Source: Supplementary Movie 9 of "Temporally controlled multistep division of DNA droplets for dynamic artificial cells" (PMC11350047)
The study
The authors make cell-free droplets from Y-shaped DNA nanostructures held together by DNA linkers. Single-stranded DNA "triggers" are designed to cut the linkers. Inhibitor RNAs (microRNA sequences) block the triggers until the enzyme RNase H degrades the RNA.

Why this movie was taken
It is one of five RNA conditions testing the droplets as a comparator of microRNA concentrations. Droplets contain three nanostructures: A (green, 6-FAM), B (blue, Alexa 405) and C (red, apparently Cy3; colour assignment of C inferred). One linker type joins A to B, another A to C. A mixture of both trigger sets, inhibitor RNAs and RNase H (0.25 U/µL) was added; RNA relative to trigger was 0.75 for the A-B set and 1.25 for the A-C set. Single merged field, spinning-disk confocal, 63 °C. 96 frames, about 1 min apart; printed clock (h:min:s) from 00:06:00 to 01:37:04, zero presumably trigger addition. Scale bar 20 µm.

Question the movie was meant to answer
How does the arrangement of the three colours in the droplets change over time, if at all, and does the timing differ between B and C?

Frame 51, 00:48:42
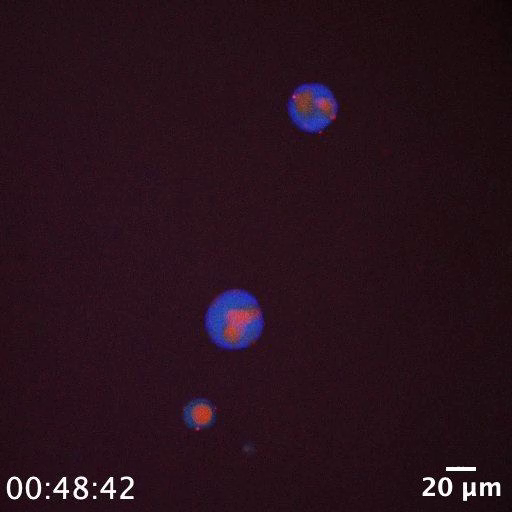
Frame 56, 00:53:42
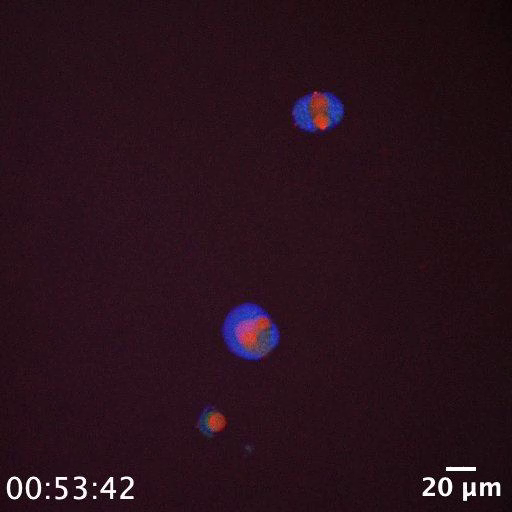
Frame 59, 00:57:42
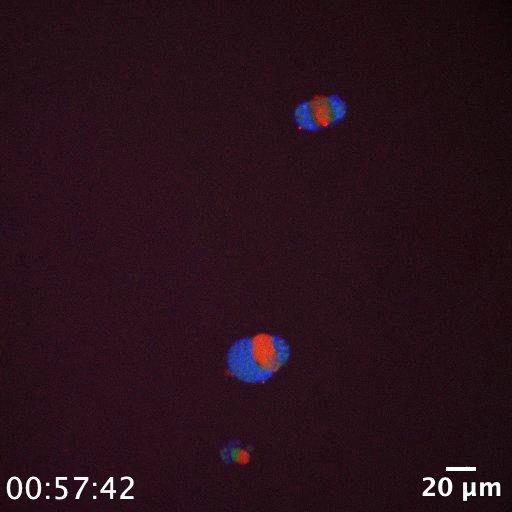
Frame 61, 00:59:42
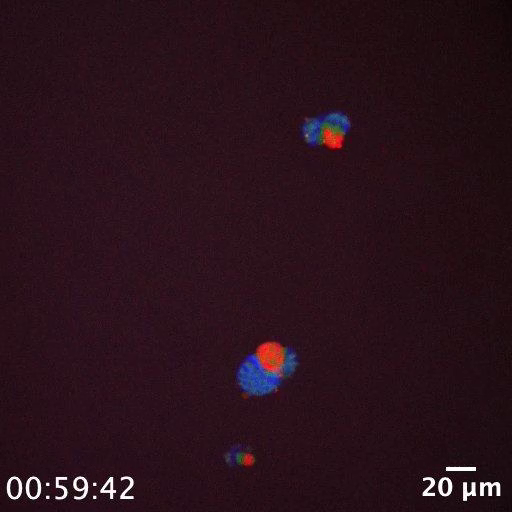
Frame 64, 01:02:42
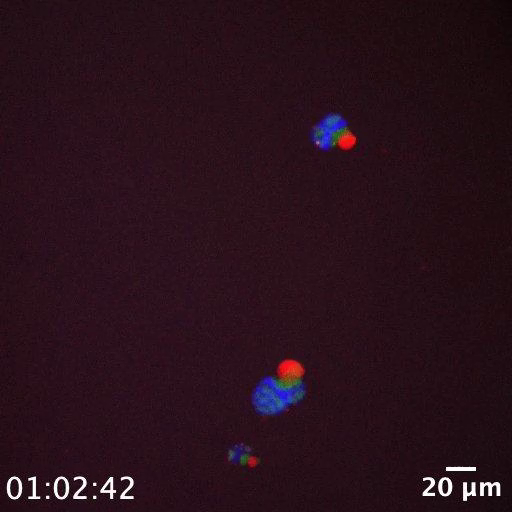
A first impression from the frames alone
Each droplet travels during its own demixing, then stops. Seen: the largest droplet stays nearly in place for about 38 frames and drifts slowly afterwards. It then covers several of its own diameters while C emerges and A separates, and barely moves after about frame 71. The smallest droplet jumps a few tens of micrometres between frames 55 and 58, as A breaks away in it, and then stays put. The upper droplet makes its clearest step between frames 60 and 61, the minute its C-bearing band collapses to one side. The moves happen at different times, so a stage shift does not explain them. All moves share roughly one direction (toward the bottom and right of the field). C leads in the smallest droplet but sits at the side or rear in the largest. Inference: reshaping probably breaks adhesion to the coverslip, so a weak flow or tilt carries the droplet until it re-adheres. Alternatively, composition gradients at the changing interfaces drive brief Marangoni propulsion. The notes mention shifts only as a nuisance.

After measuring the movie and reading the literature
Droplets slide one way around their demixing
In this one movie 3 of 3 large DNA droplets slide in nearly the same direction around the time their components separate, but in a companion movie 6 of 12 droplets with nothing left to separate drift about as fast, so a weak current carrying unstuck droplets is the likelier, though untested, cause.

Three limits come first. The tracer test in this movie failed, flow and adhesion were not measured, and three droplets are too few to test timing against demixing.

The movements themselves are seen in 3 of 3 large droplets. The smallest covers about 57 px between frames 55 and 59, the upper takes a 17.5 px step at 60-61, partly shape change, and the largest travels about 163 px between 49 and 83. A faint neighbour keeps its place while the first moves begin, so a stage shift is not the cause.

The statement that each travels during its own demixing and then stops is too tidy. The largest starts before its A/B striping is clear. The smallest stops on reaching a stationary remnant. A still-mixed droplet was already moving at frames 1-3.

The headings of all three agree within about 12 degrees, which suggests an outside cause. The companions support this. In S6, 6 of 12 pure C droplets, with nothing left to separate, drift 73-197 px along similar headings while the other 6 stay within 7 px; among droplets containing A and B, 5 of 14 move over 50 px. In S8, 3 of 7 droplets move along one heading while still mixed. When demixing comes there, 4 of 5 tracked droplets show no step above 5 px, and in S10, 5 of 6 end within 10 px of where they began.

Some measurements point the other way. One S8 droplet steps 18.6 px late in demixing, and a large untracked one moves while its texture appears and is almost still afterwards, though it had been moving before. One S10 droplet moves 31 px at C-A demixing. Four S7 droplets show steps of 12-25 px in the demixing window that I could not tell from splitting or link errors. Reshaping may therefore help release some droplets; self-propulsion is unlikely but not excluded for single ones.

The printed clock is scrambled as by an alphabetical file sort; file order is right, since Supplementary Fig. 3 gives 01:12:42 to a scene like frame 66.

The paper plots division, not translation. A reviewer noted drift and jumps, left uncorrected. The nearest known paper I opened, PMC10275875, reports bursts at similar speed driven by vacuole popping. Only a link between demixing and release would be new, and it is untested. This is a largely ordinary effect.

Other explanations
1. Reshaping at demixing helps release a pinned droplet, which is then carried (compatible with the best explanation): about 35% in this movie. For: 3 droplets here, plus the S8 and S10 cases above. Against: of 5 tracked S8 droplets whose G-B correlation clearly falls over frames 77-98, 4 have no step above 5 px, and with the untracked large droplet it is 4 of 6; in S10, 5 of 6 with a clear fall in G-R correlation end within 10 px of their start, although 3 of 6 show a step of 6-14 px. In S6, (60,224) and (77,346) demix with net 1-2 px. No timing statistics are possible with n = 3.
2. Marangoni or composition-gradient self-propulsion: about 7%. Against: shared headings, no consistent leading phase, fast drift of pure C droplets. Not excluded for single droplets.
3. Attraction to a neighbour: about 10% for the smallest droplet's move; contact with the remnant probably explains its stop (seen as coincidence in place and time).
4. Stage shift: excluded for moves up to frame 57 by the stationary neighbour; later moves are staggered between droplets.
5. Centroid shift from shape change: part of the upper droplet's step.
6. Jetting from a popped vacuole: under 5%; no dark vacuole collapse seen.

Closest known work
PMC10275875 (opened, passages) is the nearest: DNA nanostar droplets kept from adhering by BSA move in bursts at 29-176 nm/s when internal vacuoles pop. Same: DNA droplets, cleavage-driven internal change, bursts of tens of um, similar speed. Differs: restriction enzyme, vacuole jetting away from the popping side; here headings are shared and no vacuole collapse is seen. What is left as new is only the possible link between demixing and release, untested.
PMC12078559 (not opened, search abstract): photoswitchable directional motion of DNA condensates, externally driven.
PMC11350047 (source): reviewer remark on drift and jumps only.
Checks found no demixing-driven DNA-droplet propulsion.

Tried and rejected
Tracer test in the main movie: a speck search mostly returned texture inside droplets and the printout was cut off, so it decides nothing. Scale-bar measurement failed in checks. Automatic linking was unreliable in S2 and in early S6 and S7. Median-motion subtraction was not used for S6 frames 37-50, where pinned droplets are the reference. G-B correlation is confounded by the C phase in the upper droplet, rising again at frames 60-75, so onset there was judged by eye. The largest droplet was lost after frame 70; positions come from a check. Later S8 tracks (frames 100-126): of 4 whose G-B correlation falls below -0.4, 3 have no step above 3.1 px and 1 has a 6.2 px step; they may be the same droplets as earlier, so are not pooled.

